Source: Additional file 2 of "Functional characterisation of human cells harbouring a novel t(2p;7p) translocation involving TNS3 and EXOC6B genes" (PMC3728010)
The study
The authors culture skin fibroblasts from a patient (the proband) with a balanced translocation, t(2;7)(p13;p12), that disrupts the genes for Tensin3, a cytoskeleton-regulating protein, and ExoC6B, an exocyst component. They compare these cells with fibroblasts from an age-matched healthy control for gene and protein expression, cell shape and movement.

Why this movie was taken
It is the proband half of a scratch-wound assay; Additional file 1 is the matching control. Cells at about 90% confluence were loaded with Cell Tracker Blue, a live-cell dye (blue), then scratched with a pipette tip (0.58 mm orifice). Single panel, widefield fluorescence, 5x air objective, 37°C and 5% CO2. Images were taken every 1 h for 72 h from wounding. No clock or scale bar is visible in the frames supplied. The file has 443 frames (about 367 distinct), more than hourly imaging would give, so time per frame is unsure.

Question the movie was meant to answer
How do the proband fibroblasts at the wound edges behave over 72 h, and does the cell-free area change, and when?

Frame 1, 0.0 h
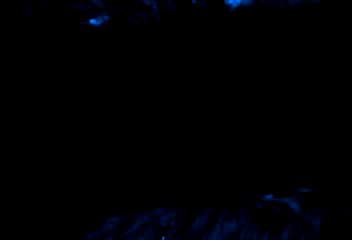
Human skin fibroblasts are facing a fresh scratch, and the question is how well they can move into it. A fibroblast at a free edge normally polarises toward the space, pushes out an actin-driven lamellipodium, grips the matrix through integrin adhesions and hauls its rear forward. Fibroblasts adhere to one another only loosely, so they tend to cross as individuals rather than as a sealed sheet. The proband's translocation disrupts two genes relevant to this cycle: Tensin3 couples integrin adhesions to actin, and ExoC6B belongs to the exocyst, which tethers secretory vesicles at the plasma membrane and, in other cells, supplies the leading edge. Altered dosage could therefore change migration, but judging that requires the control movie.

At the start the wound is open. Cell Tracker Blue, retained in the cytoplasm, marks cells only along the two opposing margins, and no labelled cell lies between them, including in the close-up. One margin holds faint, elongated, roughly parallel fibroblasts, with a few cells slightly ahead of them; the other shows scattered dim cells and two bright clusters, perhaps rounded or damaged by the tip. Because labelling is uneven and weak, very dim cells or thin protrusions could be missed.

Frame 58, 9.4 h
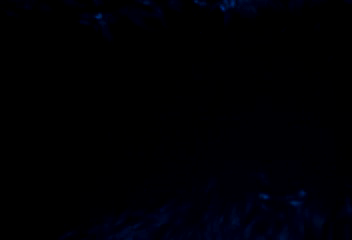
The fibroblasts at both margins have begun to enter the wound, but only as a few individuals, and the gap stays almost entirely open. At the upper margin, the compact left-hand cluster first flattens and broadens. From about 8 h an elongated cell or process extends from it into the space and lengthens further by 9.4 h. At the opposite margin, faint elongated cells now lie ahead of the original front, while the brighter cells there have barely advanced and look more compact, joined only by a thinner, fainter strand.

This slow start fits cells that must respread and polarise before adhesion and traction carry them forward, though neither actin nor adhesions are labelled. The spreading shows that the left cluster contains living cells, making lethal scratch damage there unlikely. Overall brightness fluctuates between time points, so dimming cannot be read as dye loss or death, and the faintest leaders could have been missed earlier.

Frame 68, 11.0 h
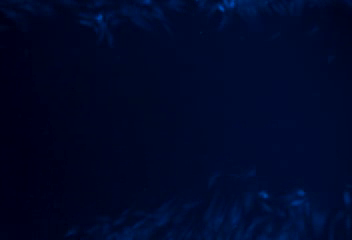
The fibroblasts keep edging into the wound one by one, and the gap remains wide open, with no cell bridging it. At the upper margin, the left cluster now resolves into several elongated cells or processes fanning into the space, and the longest extends a little further, mostly after 10.2 h. At the opposite margin, one of the faint leaders shifts sideways, along the wound rather than straight across, and the other gains little ground. This fits loosely coupled fibroblasts that polarise individually, so their movement need not translate into closure. The bright cells behind them stay almost in place, perhaps because they have not fully respread.

Fluorescence rises in cells and empty space alike, so this is a background or exposure change, not greater dye uptake. It probably explains why faint cells emerge ahead of the upper right margin: they cannot be counted as arrivals, and the earlier impression of only a few leaders may be an undercount.

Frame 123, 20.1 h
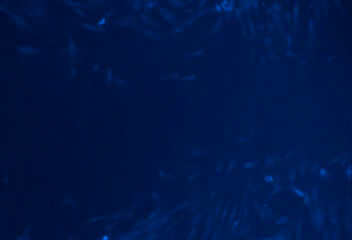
The fibroblasts have moved from hesitant entry to sustained migration from both margins, and the wound is clearly narrower, though no cell bridges it. The advance builds gradually, becoming plainer after about 15.5 h. It is already evident at 18.6 h against a dark background, so the brighter current frame does not create it.

At the upper left margin, elongated cells leave the cluster and travel separately, while one compact bright body stays behind. At the upper right, fibroblasts stream inward with their long axes across the wound. Others lie along it, and one leader appears to turn sideways after 18.6 h. The opposite front also advances behind scattered leaders, and its formerly stalled bright cells now separate and shift forward.

These cells can evidently polarise and migrate despite the translocation, probably through repeated protrusion, adhesion and rear release. Weak cell-cell coupling would explain the ragged front. Division could add cells behind it, but none is resolved here, and any migration defect still needs the control.

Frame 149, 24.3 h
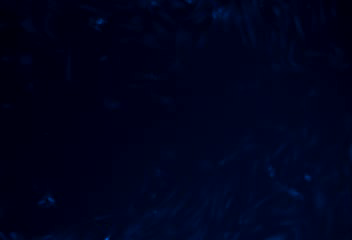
The proband fibroblasts keep migrating from both margins, narrowing the wound most on the right, where faint cells approach from both sides; no clear bridge is visible. Upper-left leaders travel deeper as separate individuals, some changing direction. The lower-right front also advances, already clear by 23.7 h, while faint cells pull ahead of the brighter ones. One compact bright cell there elongates toward the wound from about 21.5 h, consistent with respreading and polarisation, yet its body barely advances. Front progress therefore depends on cells of differing motility, with no sign of a coordinated sheet.

At the lower left, an elongated cell comes out from its own margin at about 20 h and heads into the wound. By 21.5 h its body is compact and bright with a thin process pointing inward, and the body then follows that way until 23.7 h. This is the order expected of a polarised cell that protrudes, adheres and pulls its rear up, so mitotic rounding is not needed to explain the brightening. The paired bodies at 22.2 h match positions before and after, so they are probably blended time points; the two-lobed form at 24.3 h cannot establish division. The final dimming affects the whole field and is not dye loss.

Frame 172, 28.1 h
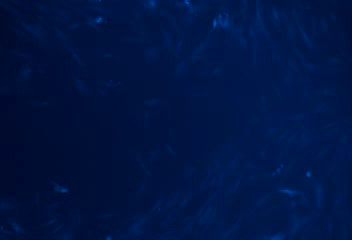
The proband fibroblasts have almost crossed the wound on the right, where faint cells scattered through the former gap leave no clear boundary between the fronts. Some are visible by 26.8 h, although the brighter final background exaggerates their apparent gain. The left stays largely open. There, one upper-front leader advances into the space, while two others travel along the wound in opposite directions, one steadily rightward and the other leftward. These cells evidently sustain polarity and traction, but weak mutual guidance probably lets each choose its own heading, so much of their movement does not close the gap.

The bright lower-left cell moves inward mainly before 25.6 h, then slows, trailing a tapered process, and turns along the wound. Its doubled form at 25.0 h matches its neighbouring positions, and one body remains afterward, so the earlier two-lobed form was probably blending too, not division. At the lower right, a compact bright cell still barely moves.

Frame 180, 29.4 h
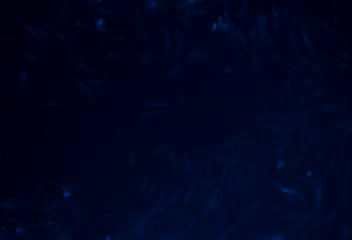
The proband fibroblasts keep changing shape and heading, but close little more of the wound; the left and centre remain open. The bright lower-left cell draws in its trailing process and becomes compact, shifting along the wound and slightly back toward its own margin. Its trailing side already narrows by 28.6 h, while the field is brightening, so retraction is probably real, although the later dimming may hide a thin remnant. This fits rear release by actomyosin contraction, or loss of polarity before reorientation; rounding for mitosis is possible, but no division is seen.

Elsewhere, the far-left leader continues along the wound, and the central leader also lies lengthwise and drifts that way. At the lower right, a small bright cell edges toward the space, while the compact one beside it stays put. Faint cells on the right fade with the whole field after 28.9 h, so the near-closure there has neither demonstrably advanced nor reversed.

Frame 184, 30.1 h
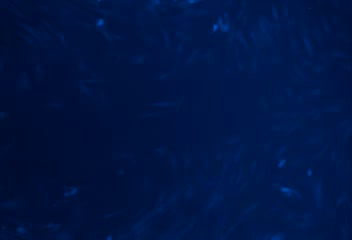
The proband fibroblasts keep reorienting individually, and the left and centre of the wound stay open. The bright lower-left cell, compact at 29.4 h, appears to be moving again, along the wound and slightly inward. A second body appears beside it from 29.8 h and strengthens as the original dims, so the pair is probably one cell blended between two time points, not daughters. The new body is more elongated and slanted, suggesting that rounding was a pause for repolarisation; this makes mitosis less likely but does not exclude it.

At the lower right, the small bright cell becomes a single body elongated toward the wound, while its compact neighbour stays put. A small cell brightens in place ahead of the lower-left front. It may have rounded, thickening its dyed cytoplasm, or moved there between time points. The central leader barely moves. Rising background probably explains most faint cells emerging from the upper margin, so they are not clear evidence of closure.

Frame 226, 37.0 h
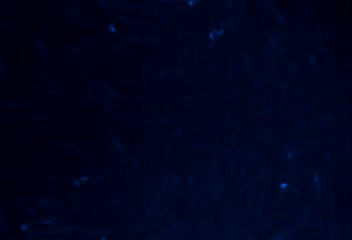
The proband fibroblasts now occupy most of the left and centre of the wound, and the clear area falls from about a fifth of the field to about a twentieth, most of what remains lying at the left. They do so mainly as individual cells. The clearest is a faint upper-front cell left of centre, which moves steadily toward the opposite margin from about 31 h and slows near the end. Faint cells also spread around it by 33-36 h, in dark fields as well as bright ones, so their arrival is not just a change in brightness. Sustained directed movement implies that polarity, traction and rear release can be maintained for hours in at least some of these cells.

Others are less persistent. The bright lower-left cell runs along the wound until about 32.4 h, then reverses while edging inward; its final paired form could be a blend or division. The upper-left bright body, earlier left behind, finally moves along and slightly into the wound, mostly after 33.5 h. At the lower right, one compact cell elongates, while another becomes compact.

On the right, long fibroblasts align across the former gap at 33.5-34.7 h; their later fading follows the darker field and does not indicate retreat.

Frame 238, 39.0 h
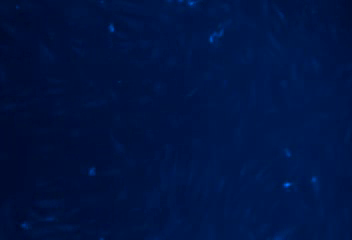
The proband fibroblasts keep filling what little clear space is left: elongated cells now cover the right and centre, and the largest clear patch is at the lower left. The bright lower-left cell makes the clearest advance, moving inward while turning again, so that it once more travels along the wound in its original direction, before the reversal. Its paired bodies at 37.0 and 38.0 h each resolve into one body at the newer position, so the final pair in the previous note was a blend of time points, not division. By 39.0 h this cell has turned its long axis more across the wound, probably repolarising toward the space.

The faint upper-front cell that had crossed left of centre now holds its position near the opposite front, perhaps because contact with cells there has slowed it. At the lower right, the compact cell shifts slightly and elongates along the wound, while its neighbour gathers its dyed cytoplasm toward its wound-facing end, trailing a fainter tail.

Faint cells emerge across the former gap as the whole field brightens after 38.0 h. Most were already there at 36 h, so they show that the space is occupied rather than newly invaded.

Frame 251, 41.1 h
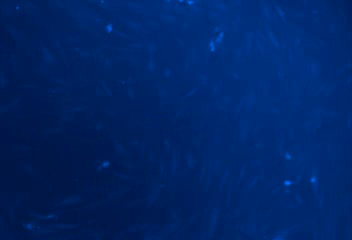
The proband fibroblasts have now covered nearly all of the former gap on the right and in the centre, where elongated cells lie close together, so the remaining advance is into a clear patch at the lower left. The bright lower-left cell again moves along the wound and inward, at the edge of that patch, keeping the heading it resumed after 37 h. Its long axis now slants along that path, so polarity and rear release are evidently sustained. Its two-lobed form at 40.8 h gives way to a dominant newer body, which fits another blend of time points rather than division.

At the upper front, right of centre, the wound-facing part of a kinked bright structure moves inward while the rear part stays. By 41.1 h they look like two separate elongated bodies, perhaps neighbours parting or one cell stretching, with its thin middle too dim to see. At the lower-left front, a faint elongated cell also shifts along and slightly into the wound.

At the lower right, one small bright cell becomes compact and slips slightly backward, while its neighbours barely move. The late brightening makes faint cells easier to see but does not create the coverage.

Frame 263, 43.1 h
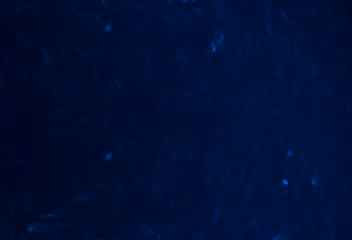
The proband fibroblasts have little clear space left to close, and they now mostly reposition within an almost covered field. Only the lower-left patch stays open, ringed by elongated cells, and it does not shrink in these two hours. The bright lower-left cell again makes the clearest advance along the edge of this patch, but its path now turns more directly across the wound. It compacts by 41.4 h, a second body appears ahead by 41.8 h, and one slanted body remains at the newer site by 42.4 h. That sequence fits another blend of time points rather than division. The cell is probably re-aiming its leading side while still releasing its rear.

At the lower-left front, a faint elongated cell continues along and slightly into the wound. At the lower right, the small cell that had slipped back edges inward again, so its retreat was brief, while its neighbours shift little. The two upper-front bodies stay close and look joined by 43.1 h, which weakens the idea that neighbours were parting.

The coverage is plainest at the brightest point, near 42.1 h. The later fading of faint cells is field-wide, not retreat.

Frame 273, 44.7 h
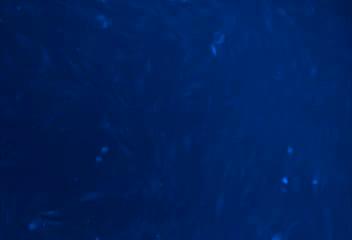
The proband fibroblasts keep changing heading individually in an almost covered field, and the last clear patch, at the lower left, does not shrink. The bright lower-left cell at its edge first continues across the wound, now angled slightly back along it. A second body appears ahead from 43.6 h, and by 44.2 h only that body remains, rounder than before, again fitting one cell blended between time points. Another body then emerges at 44.7 h toward the cell's own margin. If this is the next position, the cell has turned back; division cannot be excluded until the pair resolves. A faint compact cell with a thin process lies just ahead, about one cell length away, so contact with thin, unseen processes might have prompted repolarisation. In contact inhibition of locomotion, a colliding cell stops migrating toward its neighbour [PMC4761371], but no contact is resolved here.

The upper-left bright cell also seems to shift back from the wound. At the lower-left front, the faint elongated cell continues along the wound, while at the lower right one small cell edges inward and its neighbours barely move. Late brightening is field-wide, so newly visible faint cells are not clear arrivals.

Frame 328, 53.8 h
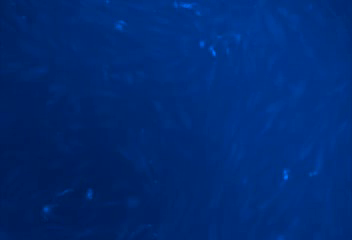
The proband fibroblasts now fill much of the last clear patch, at the lower left, while the bright cells around it wander. The patch still looks open and ringed by elongated cells at about 47 h; from about 49 h faint cells appear inside it, and by 53.8 h most of it is occupied. The bright lower-left cell takes no part in this. Its pair becomes one body by 46.2 h, so the 44.7 h image was a blend, not division, and the cell has turned back. It retreats toward its own margin, quickly until about 47.7 h, then more slowly, staying compact. Contact repulsion or lost front-rear polarity could explain this, but no contact is resolved.

At the lower-left front, another bright cell moves inward and along the wound, nearly stopping after 50.8 h. At the lower right, the leading bright cell withdraws until it lies against its neighbour, while the third moves inward and ends beside a long process or faint cell.

The upper-front structure resolves into several bodies from 49.3 h, reviving the idea of neighbours parting. Another compact body comes up beside them within one hourly step, near 53 h, with no bright cell approaching and the leader unchanged. A dim cell rounding there would explain it well; rapid arrival or division is less likely but not excluded.

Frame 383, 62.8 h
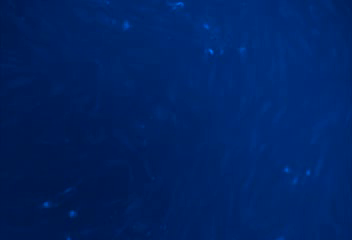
The proband fibroblasts now form an almost continuous cover of elongated cells over the former gap, including most of the lower left, where the last small clear spots shrink further by about 60 h. On the right they lie mainly across the old wound, while at the upper left they lie mainly along it. Only cell bodies show, so narrow spaces between cells could remain.

Of the two bright lower-left cells, the one nearer the wound withdraws toward its own margin, pauses around 56.7-58.2 h while shifting along the wound, then reverses that sideways course and keeps withdrawing. It stays compact, so polarity is probably weak or short-lived. The other creeps slightly inward. At the lower right, the two touching cells part, mostly by 58.2 h, as one backs toward its margin and dims. Their contact was therefore temporary, consistent with contact inhibition of locomotion, though random turning would look similar.

At the upper front, a bright cell moves inward until about 57 h and then stalls, while another creeps inward nearby. The compact body that had come up beside this group is no longer distinct by the end, so rounding and respreading, arrival, division or fragmentation remain possible. Motility persists, but with little free edge left, crowding probably explains why it brings little net advance.

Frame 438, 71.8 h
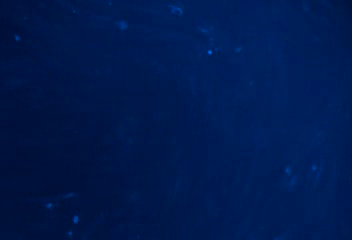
The proband fibroblasts remain motile to the end of the recording, but the former gap is already covered, and their turns and reversals largely cancel. The retreating lower-left cell keeps moving toward its own margin, faster after 65.8 h, then turns along the wound and slightly inward after 68.9 h. Its two-lobed form at 70.4 h becomes one body, again favouring a time-point blend over division. A cell behind it edges inward, slips back and advances again, so front-rear polarity here is probably short-lived.

At the far upper left, a bright cell enters view at 65.8 h and heads along and into the wound, then stalls after 68.9 h. At the lower right, one cell advances mainly before 65.8 h. The leading upper-front cell compacts in place, perhaps by losing spread or adhesion; death is not established.

Faint cells lose contrast as the whole field darkens after about 64 h, so their fading does not mean that the gap reopens. Clear narrowing ran gradually from about 8 to 40 h, with the lower left filling last; judging a defect still requires the control.

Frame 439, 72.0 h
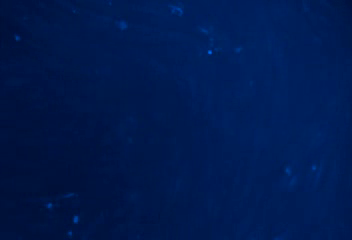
The proband fibroblasts show no visible change over these last minutes: every bright cell at both margins keeps its position and shape, and the small differences in the former gap are no larger than compression flicker. The interval is shorter than the hourly imaging and holds essentially the same exposure, so this stillness does not show that migration has stopped, and it cannot tell whether the compact upper-front cell is dead or merely poorly spread.

The recording therefore ends with elongated cells over nearly all of the former gap, seen now only at low contrast; narrow spaces between cell bodies cannot be excluded. Over the 72 h, these cells started slowly, narrowed the wound gradually from about 8 to 40 h, filled a last patch at the lower left by about 55-60 h, then kept moving with little left to close. Polarity, traction and rear release evidently still work despite the disrupted TNS3 and EXOC6B genes. In the matching control movie, bright cells clump at both margins, only sparse faint cells enter, and much of the gap is still clear at 72 h, so this pair gives no sign that the proband cells close a wound less well.

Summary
Fibroblasts close a scratch by migrating mostly as individuals: each cell must polarise, protrude, grip the matrix and release its rear. Cell Tracker Blue shows only cell bodies, so that machinery is inferred. The proband cells left the wound empty at 0 h and sent in only a few leaders by about 9-11 h, consistent with respreading and repolarising first. Migration from both margins then built up. After allowing for field brightness, the part of the field without visible cells fell from about three quarters at 6-7 h to just over a third at 22 h, a fifth at 29 h and a twentieth by 37 h. The right side filled first, the centre by about 40 h, and a patch at the lower left last, by about 55-60 h. Bright cells meanwhile turned, ran along the wound or reversed. One crossed much of the gap until about 44 h, then retreated. The upper-front leader ended as a compact body. No division was established.

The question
The movie answers this well for one field. The edge fibroblasts enter the wound singly, with a slow start, and the cell-free area shrinks gradually, mainly between about 8 and 40 h, until elongated cells cover nearly all of it. The empty gap at 0 h, the narrowed right side at 24.3 h, the small remaining area at 37.0 h and the open lower-left patch at about 47 h show this. Narrow spaces between dim cells cannot be excluded, and contrast falls after about 64 h. The file cross-fades between images about every six frames, about 74 in all, which fits the stated hourly imaging, so the times should hold to within about an hour. In the control movie, bright cells clump at the margins, sparse faint cells enter mostly after about 40 h, and much of the gap is still clear at 72 h. This pair therefore shows no slower closure in the proband; it looks faster. One field each, with different wound shape, dye brightness and cell condition, cannot tie that to the translocation.

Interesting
First, proband cells cover their gap while control cells do not. Reduced Tensin3 could help, because it has been described as a negative regulator of cell migration in tumour cells [PMC5562834], but poor health of the control culture would do the same. The difference between the two movies is clear, its cause is not. Replicate wounds with matched dye, a viability dye and restored TNS3 or EXOC6B would separate these.

Second, bright, compact cells move little while fainter, elongated cells pass them, and the bright lower-left cell turns back after about 44 h near a faint cell. The reversal is clear; contact inhibition of locomotion or short-lived polarity could explain it. Bright control cells also round up and stay at the margins, so the sluggishness is not special to the proband and may reflect dye load or damage. Varying the dye dose, with membrane labelling to see contacts, would test this.

Third, the right side fills earlier, where upper-front fibroblasts align across the wound at 24.3 h; left-side leaders often travel along it, and the lower left fills last. Local density, a wider starting gap or matrix alignment could explain this. The asymmetry is clear, but this is one field. Replicate fields with nuclear counts and fibronectin staining, or aligned substrates, would test guidance.

